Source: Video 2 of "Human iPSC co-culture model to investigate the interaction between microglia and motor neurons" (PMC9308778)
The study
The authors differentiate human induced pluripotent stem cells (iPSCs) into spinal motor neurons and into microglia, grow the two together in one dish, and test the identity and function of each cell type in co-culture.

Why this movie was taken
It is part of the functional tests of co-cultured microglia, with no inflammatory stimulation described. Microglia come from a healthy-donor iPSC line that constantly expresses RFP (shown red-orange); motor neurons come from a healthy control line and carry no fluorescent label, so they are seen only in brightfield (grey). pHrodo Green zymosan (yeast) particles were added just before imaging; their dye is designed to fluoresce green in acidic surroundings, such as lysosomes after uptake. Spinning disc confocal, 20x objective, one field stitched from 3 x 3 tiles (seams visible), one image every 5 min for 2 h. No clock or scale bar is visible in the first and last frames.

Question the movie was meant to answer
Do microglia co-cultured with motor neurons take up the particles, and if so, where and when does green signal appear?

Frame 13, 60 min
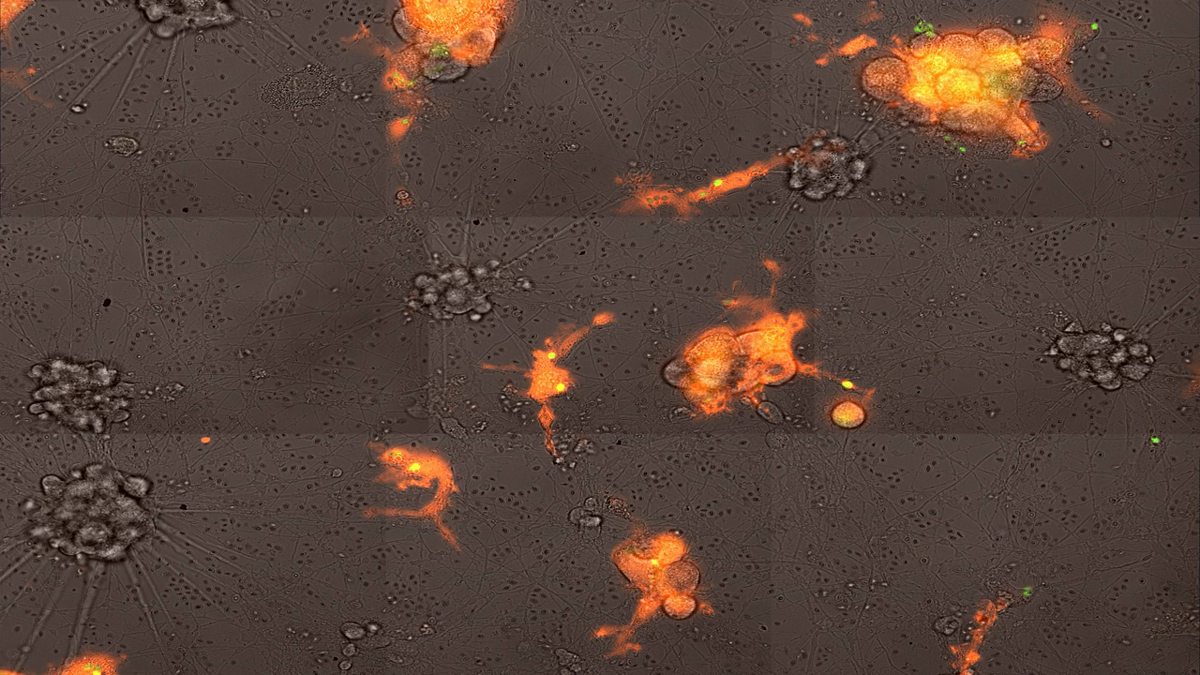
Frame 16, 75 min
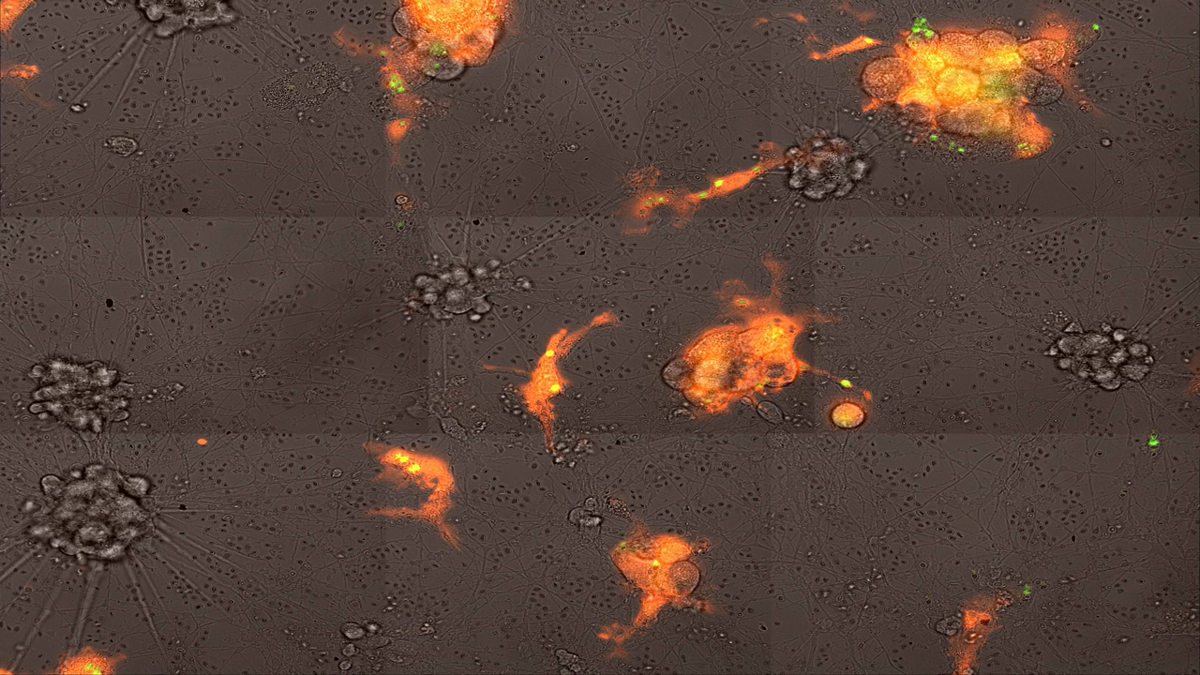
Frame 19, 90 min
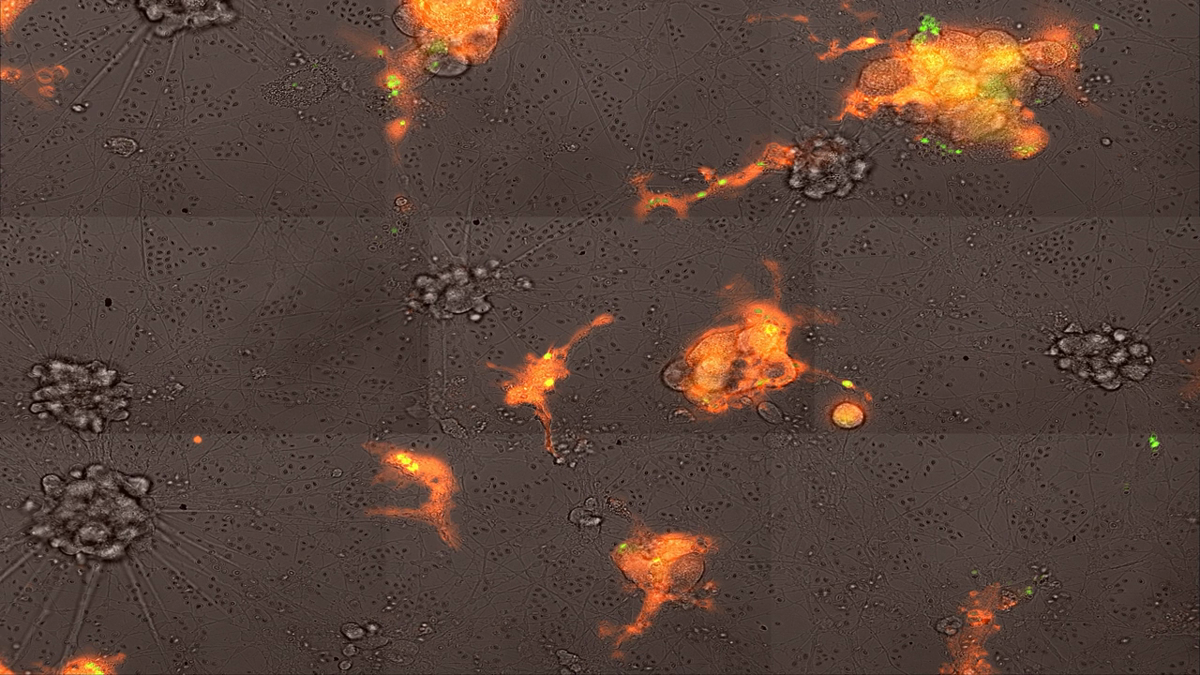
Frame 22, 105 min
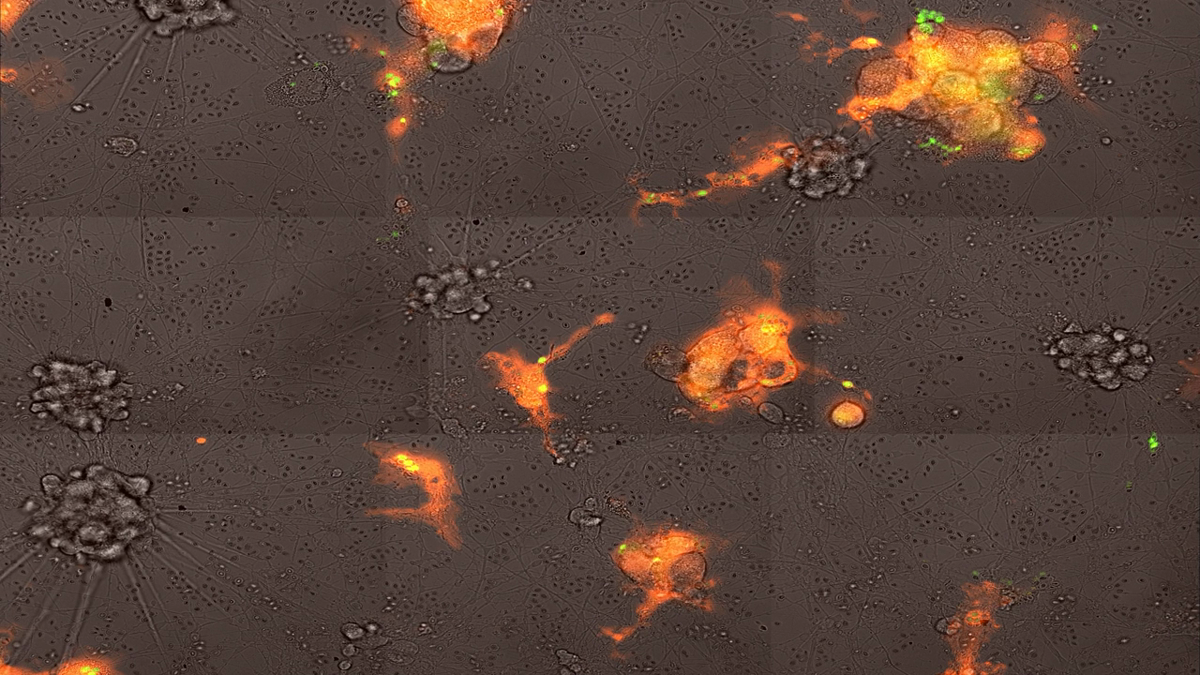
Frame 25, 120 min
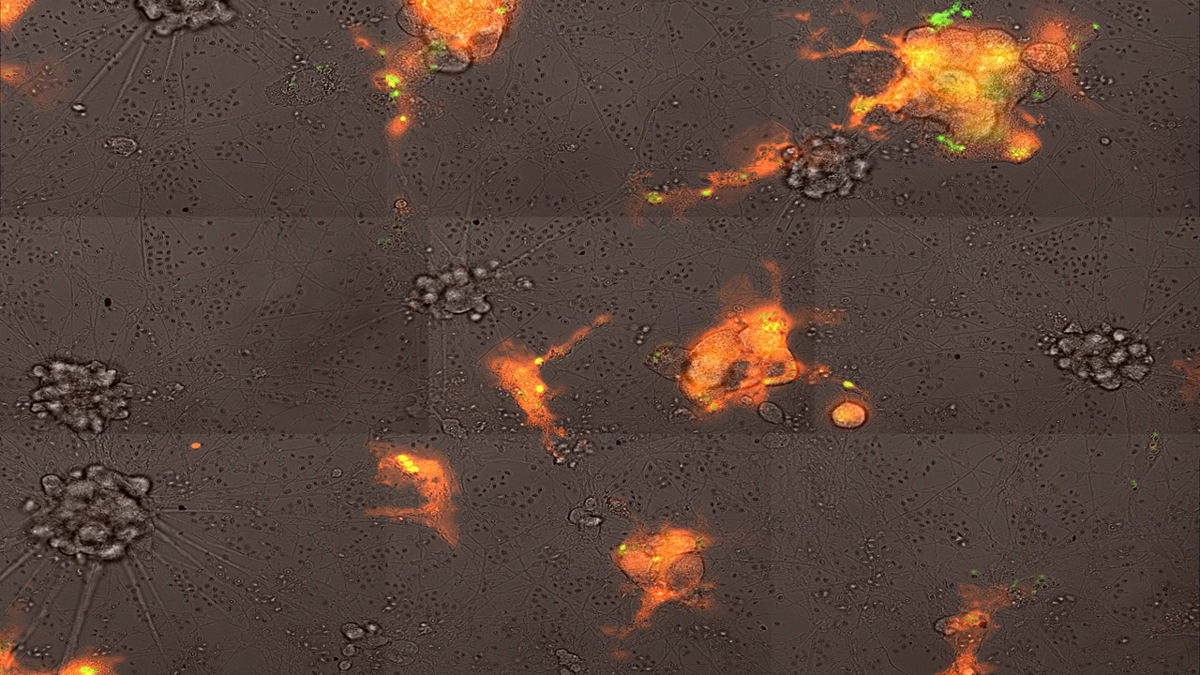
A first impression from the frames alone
Rounded cells at clusters rupture or lose RFP while spread, particle-loaded microglia survive. Seen: a tethered round RFP cell becomes a granular remnant at 55-60 min. A second round RFP cell on the same cluster disappears into fragments at 65-70 min. An RFP-poor round cell on the middle cluster turns granular at 95-100 min, and another round cell loses most of its RFP at 110-115 min. The in-view single, spread microglia carrying several pHrodo spots show no comparable sudden loss. Known: loss of cytosolic protein within one frame fits plasma membrane rupture, and zymosan signalling can prime inflammatory death in myeloid cells. Inference: vulnerability follows the rounded, clustered state rather than visible cargo load. That is the opposite of death by overeating. The number of events is small and the cause is unknown.

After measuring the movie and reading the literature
A few rounded microglia burst during feeding
Two of about 30 rounded microglia abruptly lose their red cell-filling protein and a third probably collapses, but a fourth supposed death is a living pale cell taking up yeast, and the numbers cannot show that rounded shape makes cells vulnerable.

The claim that rounded shape, not cargo, makes microglia vulnerable is untested here: it needs a death dye, z-stacks and a matched movie without particles, and none exists. The one comparison possible came out against it. Two certain and one probable loss among about 36 rounded cells (rough eye count) against none of six spread cells gives Fisher p = 1.0, and no deaths in six would occur 59% of the time at the same risk.

The movie shows red microglia among unlabelled motor neurons after yeast particles were added. Of four reported losses, two are clear. The tethered cell on the lowest cluster holds an RFP index of 90-102 for an hour, reads 3 in the next frame, and leaves a granular remnant in place. A round cell at the upper-right cluster falls from 65 to 9 between 110 and 115 min; its outline stays but its refractile edge is gone. Cluster cores and an isolated round cell do not drop with them, so bleaching, stitching and focus shift fit poorly. Loss of a soluble protein with a ghost left behind fits membrane failure; that is inference. A second cell on the lowest cluster drops by 57% and collapses into debris: probable death, with detachment or engulfment possible.

The fourth event is wrong. The pale cell on the middle cluster was already RFP-poor. Yeast gathers on its edge and turns green while the outline stays intact; Figure 5D shows the same cell full of green. It is feeding, so low RFP alone does not mean dead.

Other measurements also weaken the shape reading. Nearly all rounded cells survive, including the isolated one. The tethered cell was spindle-shaped first, so rounding may be part of dying. Several spread cells lose RFP gradually, which I cannot fully assign to thinning or bleaching. Cargo in tall cells cannot be read in one plane. Debris resembling the remnants existed in early frames. The other movie, 10 min without particles, has no obvious rupture but is too short to count.

The passages and figures of the paper that show this experiment report uptake only. Supplementary Figure 6 shows a few percent cleaved caspase 3 in fixed microglia, a baseline of apoptosis that would miss lysis. Rupture of dying macrophages is well described (PMC9754625). What remains is sporadic lytic death of two or three cells in one culture, cause unknown; phototoxicity, medium change and zymosan are all open.

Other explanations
Likelihoods 1-3 concern the cause of the deaths and may overlap.
1. Rounded/clustered state makes cells vulnerable regardless of cargo (first reader): about 7%. For: all 2-3 losses are in rounded cells. Against: p = 1.0; over 30 of about 36 rounded cells, including the lone one, do not burst; A rounded up first; cargo unreadable.
2. Zymosan-triggered inflammatory death: about 15%. For: losses at 60-115 min after addition. Against: no visible cargo in A, debris in early frames; no matched control or inhibitor.
3. Phototoxicity or change to imaging solution: about 30% as contributor. For: imaging and rinse are documented. Against: most cells survive; no low-light control.
4. Detachment, engulfment or focus shift: under 15% for A and D (ghost remains in place), about 35% for B.
5. Bleaching or display scaling: does not fit A and D; lone round cell and cluster cores stable over the same steps. It may contribute to the gradual dimming of spread cells.
6. C as a death: rejected; uptake by an RFP-poor cell.

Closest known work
Nearest opened: PMC9754625 (opened in passages): NINJ1-dependent plasma membrane rupture in mouse and human macrophages driven into pyroptosis. Same: abrupt rupture of myeloid cells. Differs: LPS plus nigericin, dyes and LDH release, no zymosan, no microglia. Left as new: only the setting (2-3 cells in a zymosan-fed iPSC microglia/motor neuron culture), not a mechanism or shape rule.
PMC9862770 (opened in passages): serial particle uptake by macrophages, zymosan included; passages read concern uptake rate, not rupture.
Not opened, abstracts only: PMC10987646, NINJ1 in ferroptosis; PMC8951213, poly-lysine adhesion induces pyroptosis in THP-1, adhesion linked to death in the opposite direction; PMC6130048, TREM2-mutant iPSC microglia, reduced survival and uptake deficits. Searches 25-27 and 32-34 returned no report of rupture by shape in zymosan-fed iPSC microglia.

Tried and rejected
First RFP boxes for A, C, D and the lone cell were misplaced, replaced in a check. First loss scan stopped before event D, extended in a check. Movie 1 scan at 10-frame lag gave 259 candidates, apparently mostly moving processes, so it is not used as a negative control; viewed by eye. Pale halo around the spread microglia at the motor neuron clump, frames 19-25, as a ballooning death: body stays bright with moving vacuoles and ruffles, so it looks like a spreading lamella; without a dye early swelling is not strictly excluded. Losses near (1195,377), (498,384) and (7,75): motion or retraction. Sudden dimming of the pHrodo spot in the upper-left spread cell at frame 11 partly recovers at frame 12 without a sudden RFP loss.

